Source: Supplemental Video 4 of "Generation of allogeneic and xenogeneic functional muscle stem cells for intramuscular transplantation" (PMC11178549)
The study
The authors take induced pluripotent stem cells from Dmd-mdx mice (a Duchenne muscular dystrophy model) carrying a Pax7-nGFP satellite cell reporter, edit the dystrophin gene with CRISPR/Cas9, and inject them into mouse blastocysts or rat morulae. They then study muscle stem cells and myoblasts from the resulting chimeras, in culture and after transplantation.

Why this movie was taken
It is part of the in vitro comparison of control and chimera-derived muscle cells. It films a culture of mouse myoblasts (edited Dmd-mdx; Pax7-nGFP) from an interspecies rat-mouse chimera, after a differentiation protocol used to make multinucleated myotubes. Companion movies show cells from Pax7-nGFP mice and mouse-mouse chimeras. It is a single greyscale panel that looks like transmitted light, with no fluorescent marker visible. No stimulation is mentioned. Frame interval, duration and scale are not given; there are 57 frames and no printed clock or scale bar.

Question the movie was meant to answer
What, if any, movement do the differentiated cells show in culture, which cells show it, and what is its pattern over time?

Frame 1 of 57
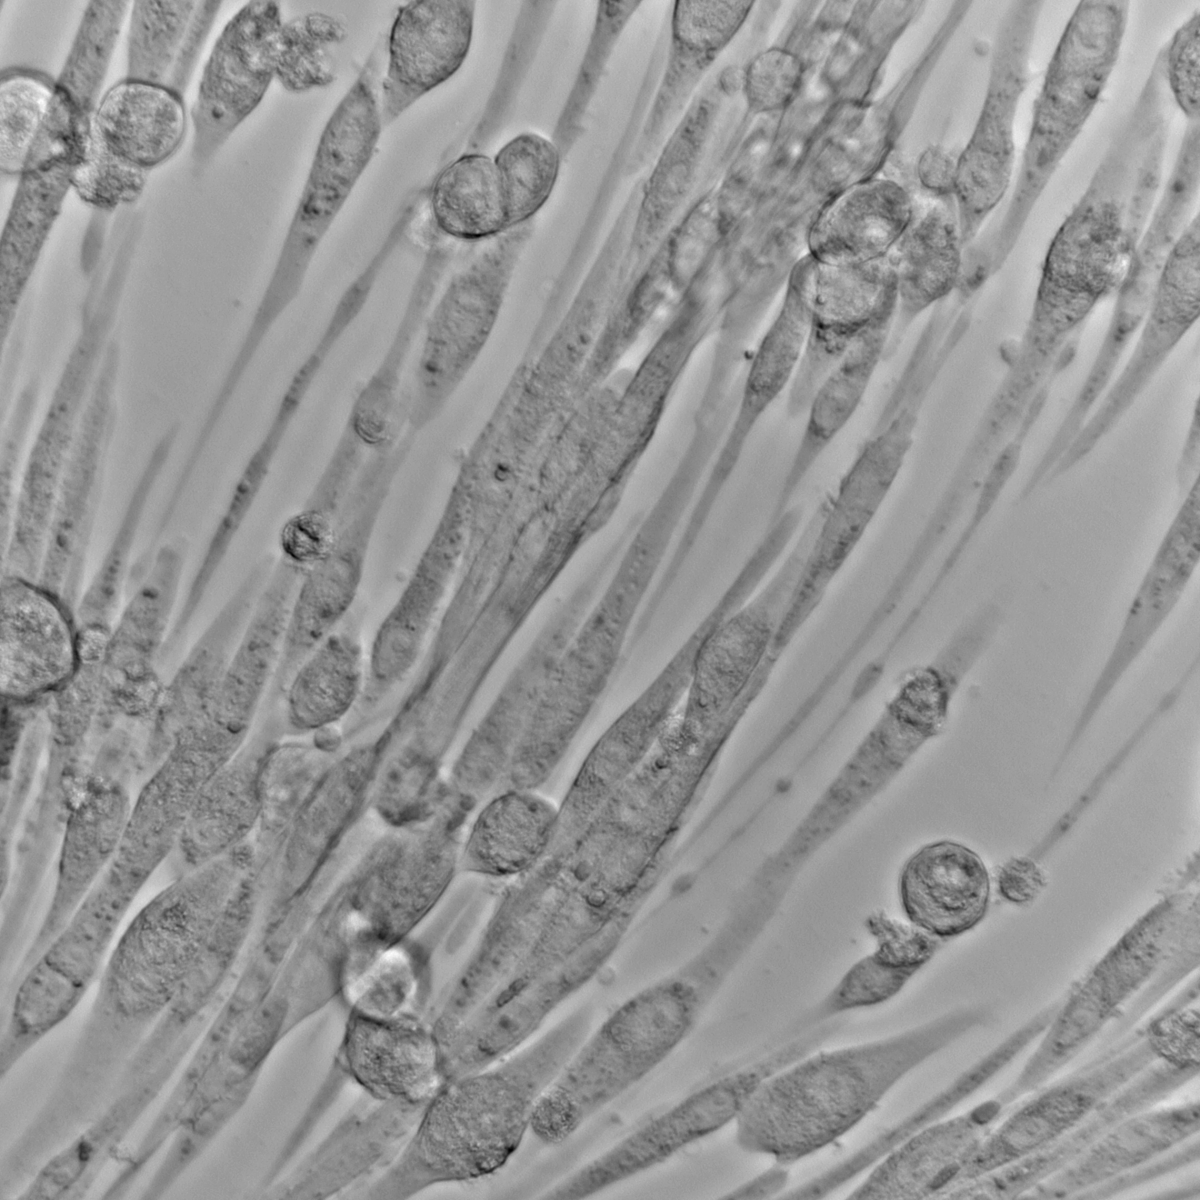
These mouse myoblasts, grown in a rat-mouse chimera from dystrophin-edited mdx stem cells, have responded to differentiation conditions by elongating, aligning and apparently fusing into myotubes. Long, tapered cells run nearly parallel, and the broad, granular straps through the centre of the culture are probably multinucleated tubes lying side by side, although nuclei are hard to count without a label. Thin spindle cells between them are probably myocytes or myoblasts that have not fused. The rounded, refractile cells and ragged clumps on top are probably detached or dying cells, common in differentiating cultures.

In other muscle cultures, differentiating myoblasts leave the cell cycle, fuse through myomaker and myomerger, and assemble sarcomeres. Mature myotubes can then twitch without nerves: spontaneous depolarization triggers calcium release from the sarcoplasmic reticulum, and myosin pulls on actin. Dystrophin couples that force to the membrane and matrix, but twitching alone would not prove that editing restored it, since mdx myotubes can also contract.

The movie therefore tests whether these cells have built working contractile machinery, and whether neighbours act together or independently. No striations are clear here, and one still frame cannot distinguish resting from contracting tubes; rounded cells attached to a myotube could later serve as passive markers of its pull.

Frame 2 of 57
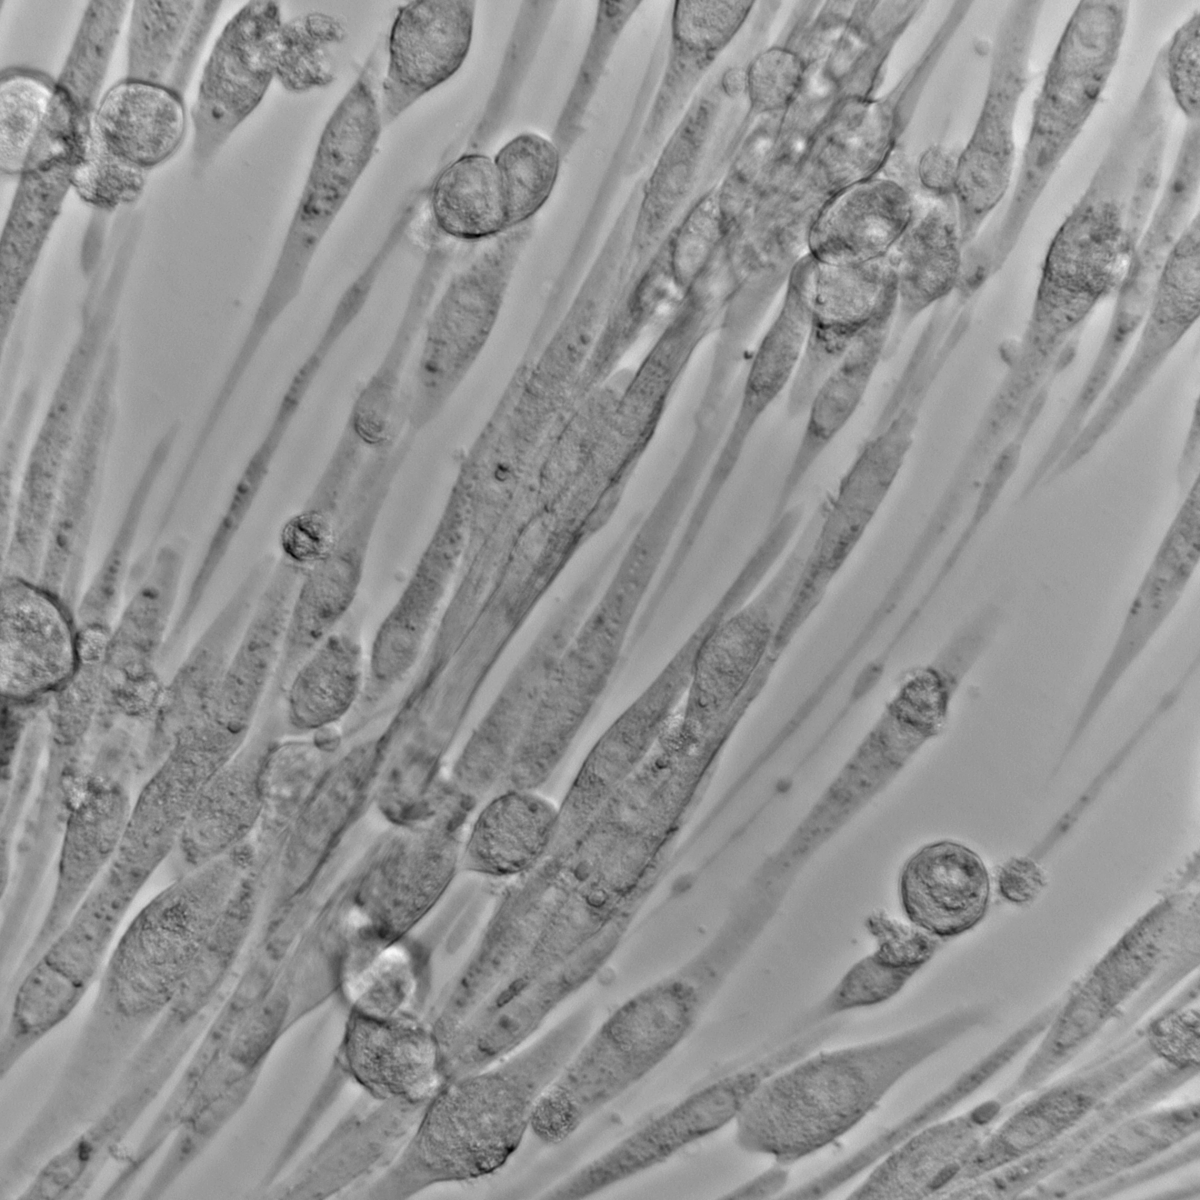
One strand in the culture has moved on its own: a narrow myotube along one flank of the central bundle, probably because it is contracting or relaxing. Its lower part, with the granular cytoplasm and the cell material attached there, slides up the long axis toward the middle of the strand. At its upper end, the clump of cells lying over it goes from smeared to sharply outlined and sits slightly farther out along the same axis, so it was probably in fast motion during the first frame.

The other tubes in the bundle, the thin spindle cells and the rounded cells away from the strand hold their places, which rules out stage drift and argues against a culture-wide twitch. Movement along the axis at both ends of one strand fits internal actomyosin force better than cell migration. The two ends are not doing the same thing at the same moment, since one is moving inward and the other outward. With two frames and no known interval, I cannot yet tell shortening from recoil, or whether the movement repeats.

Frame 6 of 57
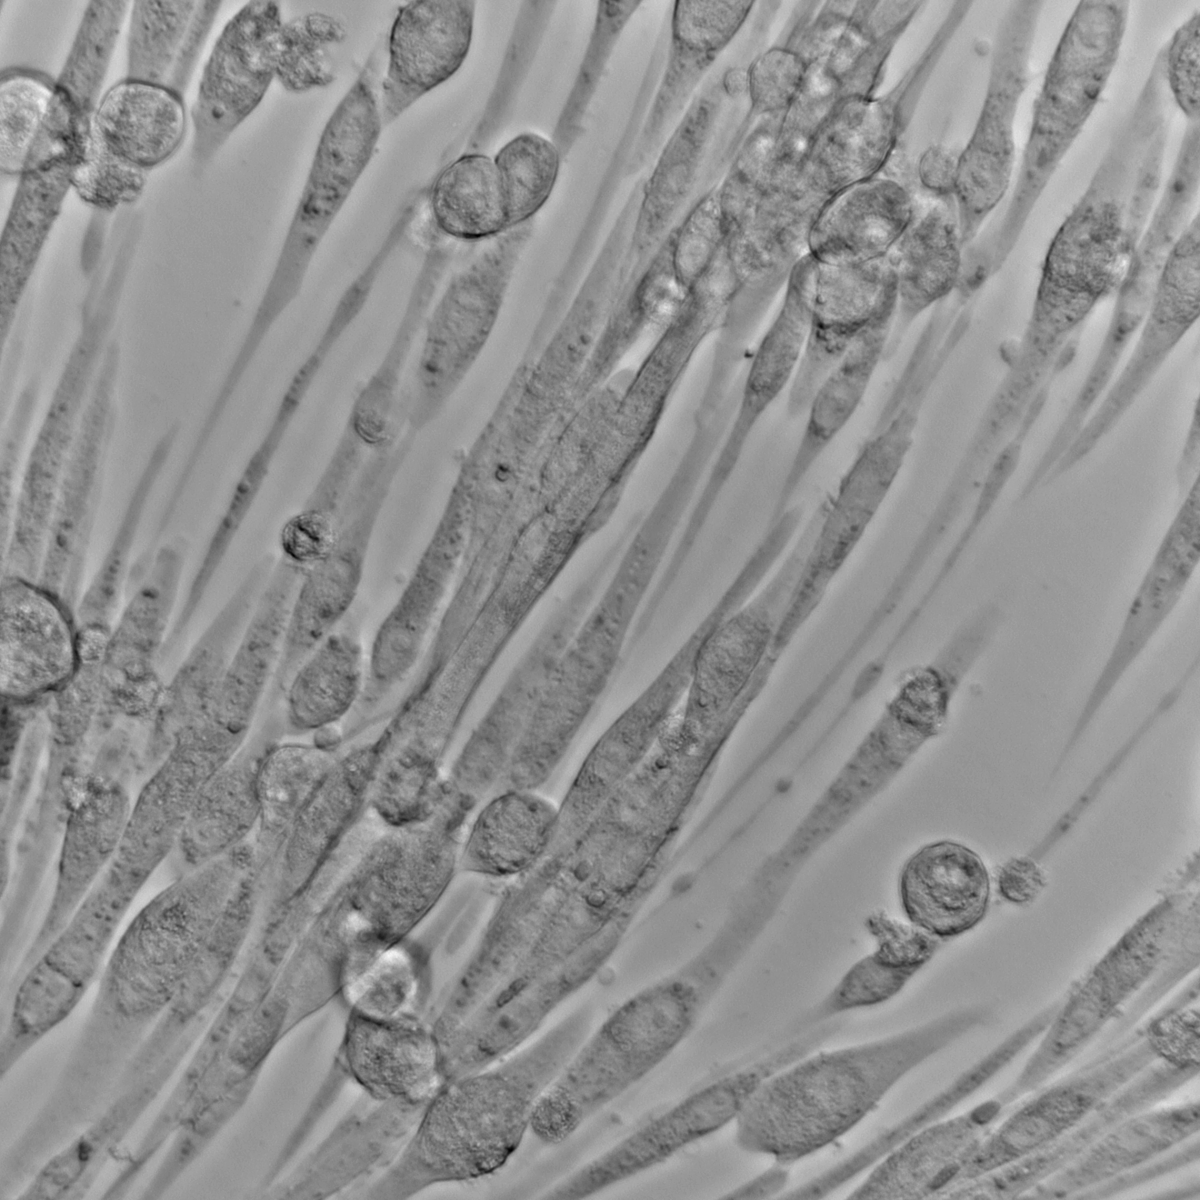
The active myotube on the flank of the central bundle is twitching repeatedly: it moves, returns to nearly its starting posture, moves again and returns, which answers the earlier question of whether the motion repeats. Both ends settle at frame 3. At frame 4 they are pulled toward each other: the clump over the upper end slides down the strand's axis and the attached cell material near the lower end slides up it. By frames 5 and 6 they have moved apart again, close to frame 3. Ends that approach and separate fit cycles of actomyosin shortening and elastic recoil, and argue against migration, detachment or lasting contracture.

At frame 4 the upper cells are already displaced and fairly sharp while the lower material is still smeared, so the lower end is probably the one still moving. The other tubes in the bundle and the spindle cells stay still, so activity has not spread, even to cells lying alongside.

Spontaneous depolarization with calcium release and reuptake is the likely driver, but calcium is not measured here. Sparse sampling could hide extra beats, so I cannot give a rate.

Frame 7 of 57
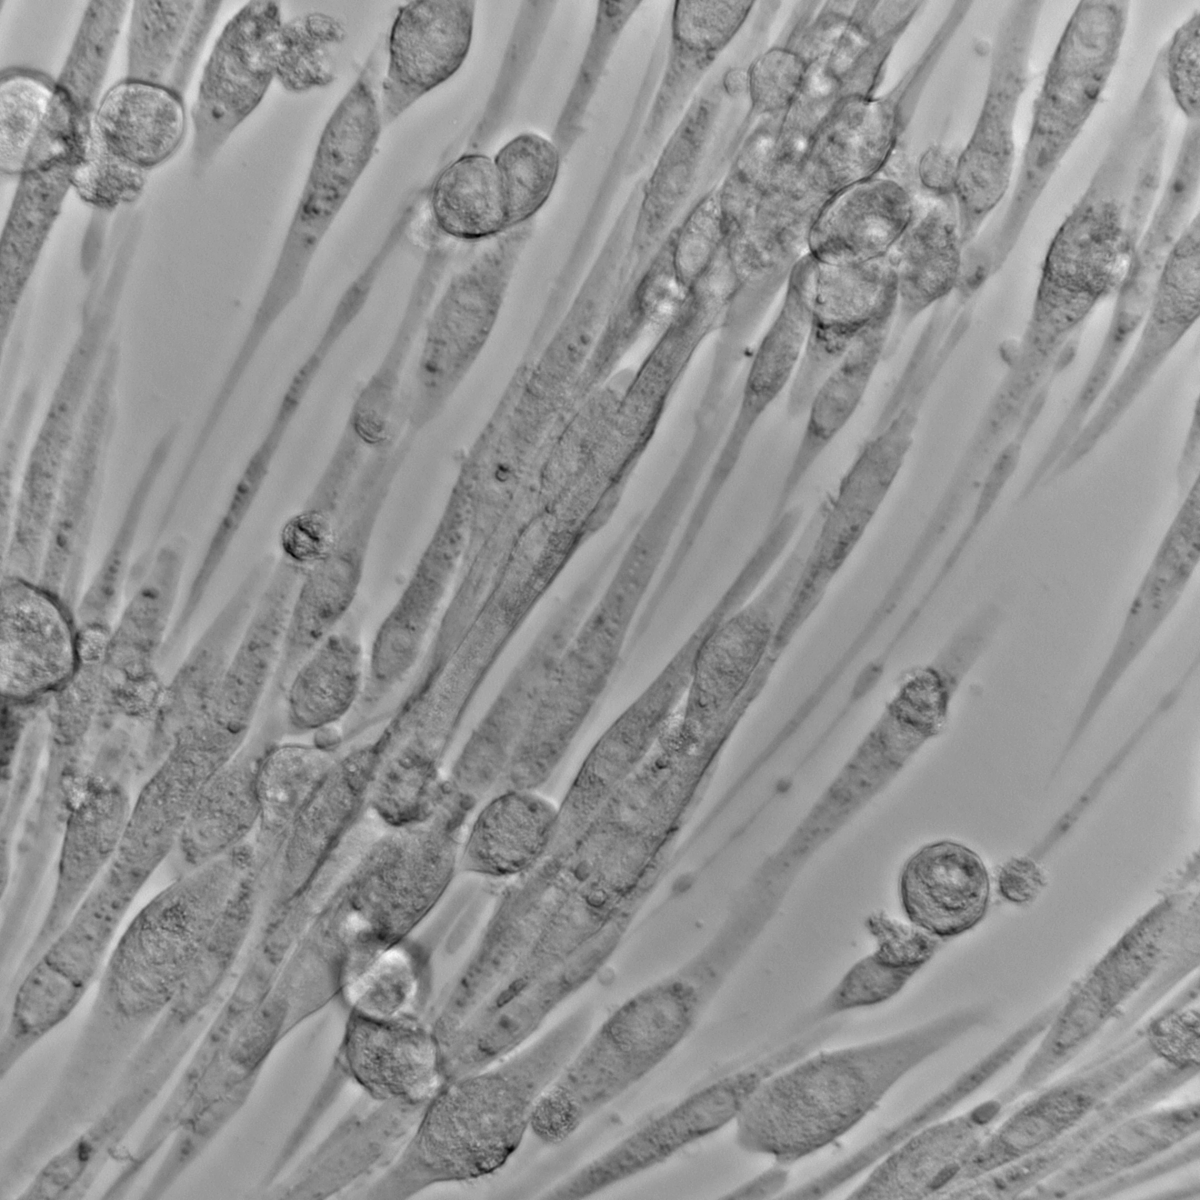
The active myotube appears to be at rest between twitches. Its lower part, the cell material attached there and the clump over its upper end keep almost the same positions and sharpness as at frame 6, and the neighbouring myotubes and spindle cells are also still. Only a trace of outward creep remains at the lower end, far smaller than a twitch, so the tube has relaxed almost fully rather than staying contracted.

Underneath, calcium has probably been pumped back into the sarcoplasmic reticulum, so few myosin heads are pulling and the elastic attachments are settling the tube toward resting length. The next twitch would then wait for another spontaneous depolarization, although neither calcium nor voltage is measured here. One quiet interval cannot show whether the pauses are regular, and a brief twitch could fall between frames.

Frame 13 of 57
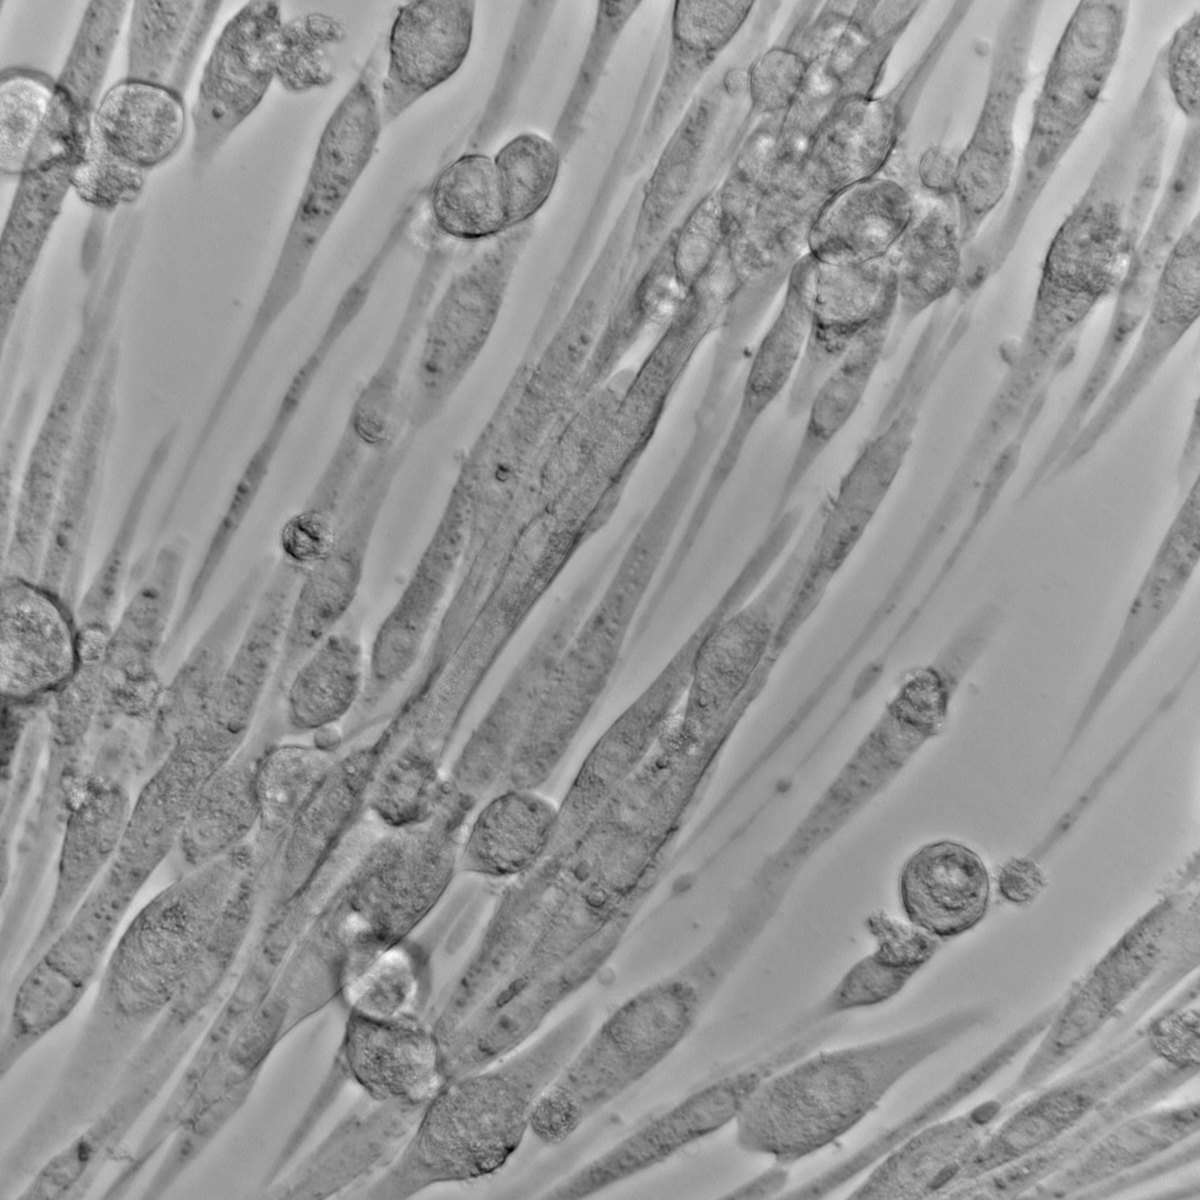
The active myotube stays between twitches through this whole interval, and no neighbouring tube or spindle cell starts to move. It is not completely motionless: the attached material near its lower end and the clump over its upper end drift slowly apart, by roughly a tenth of the twitch seen at frame 4. The last part of relaxation is therefore slow, probably because stretched attachments and passive elements in the tube recoil viscously, or because the last of the calcium is cleared gradually. The drift is smooth, with no jump back inward, which makes a brief twitch hidden between frames less likely.

After the closely spaced displacements at the start, this longer pause suggests that the tube fires in short bursts or at irregular intervals rather than with an unbroken beat. The membrane is probably staying below the threshold for another spontaneous depolarization. The quiet alone cannot distinguish this from a refractory period or depleted stores. The silence of the other tubes could mean immature contractile machinery or simply a lack of triggers.

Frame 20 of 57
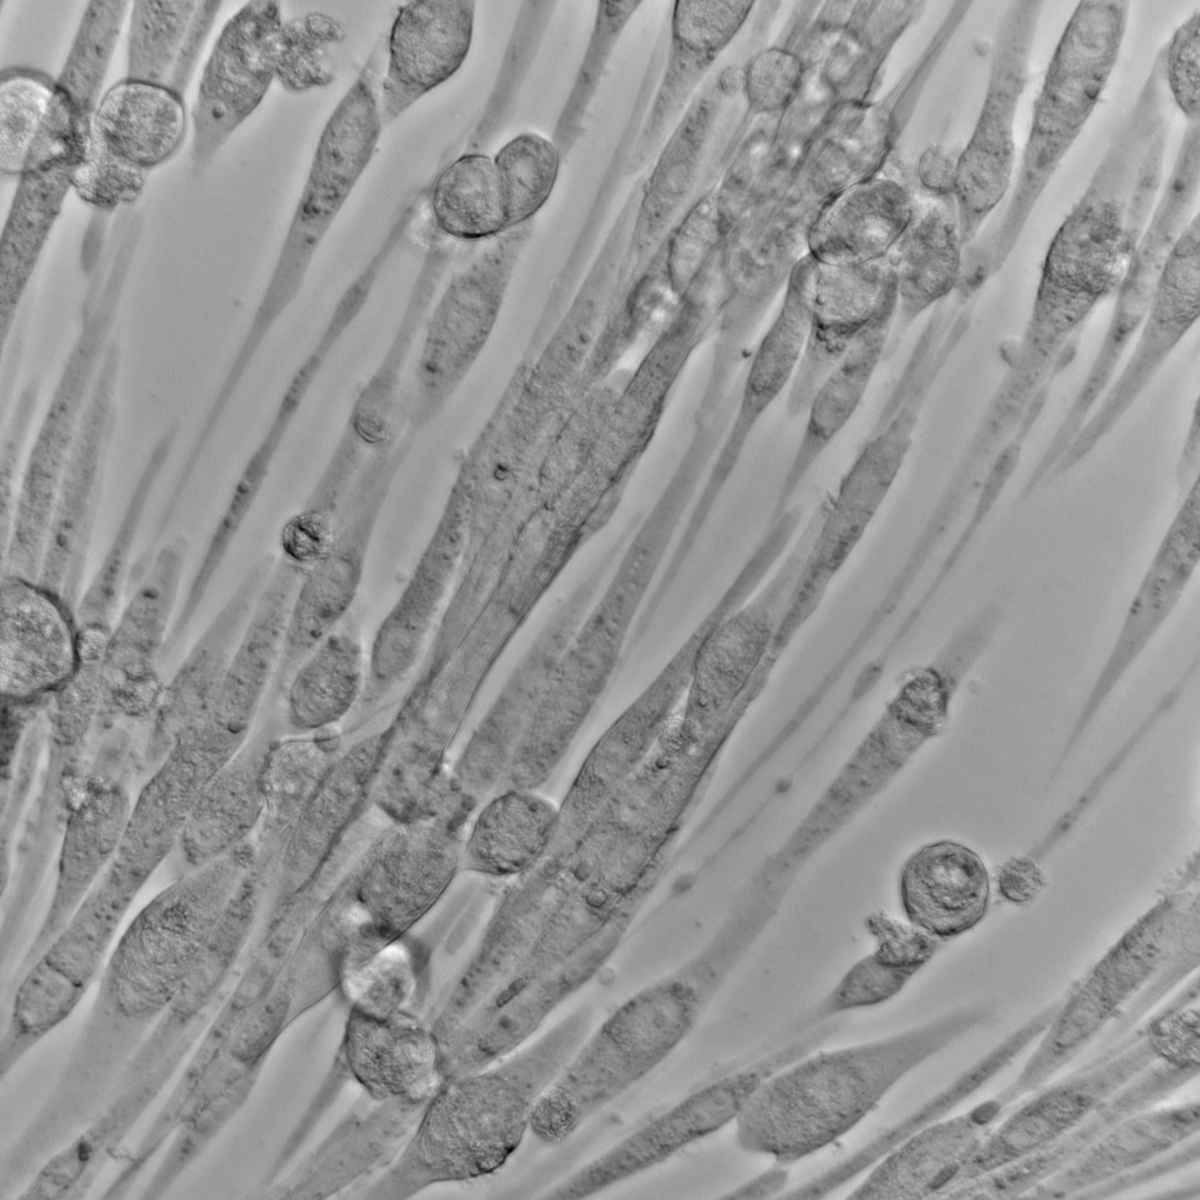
The active myotube has ended its pause and begun a new burst of twitches, which supports the earlier suggestion of bursts. It is resting at frame 14. At frame 15 the cells on its upper end are pulled well down the axis while the attached material at the lower end is smeared but has hardly shifted, and by 16 the upper end is nearly back while the lower end is still drawn in. Frame 17 catches the upper cells streaking into another twitch before the lower end follows, 18 shows the lower end still pulled in as the upper end recovers, and 19 is at rest.

At frame 20 both ends are strongly drawn toward each other, the largest shortening so far. The upper end therefore seems to move first in both contraction and relaxation. This could be excitation spreading along the tube, slack taken up in turn, or two mechanically linked tubes.

Return to nearly the same posture suggests that calcium is cleared quickly enough for relaxation between contractions, although neither voltage nor calcium is measured. Neighbouring tubes and spindle cells remain still, so excitation does not visibly spread to them. Resumption also rules out permanent exhaustion as the cause of the pause.

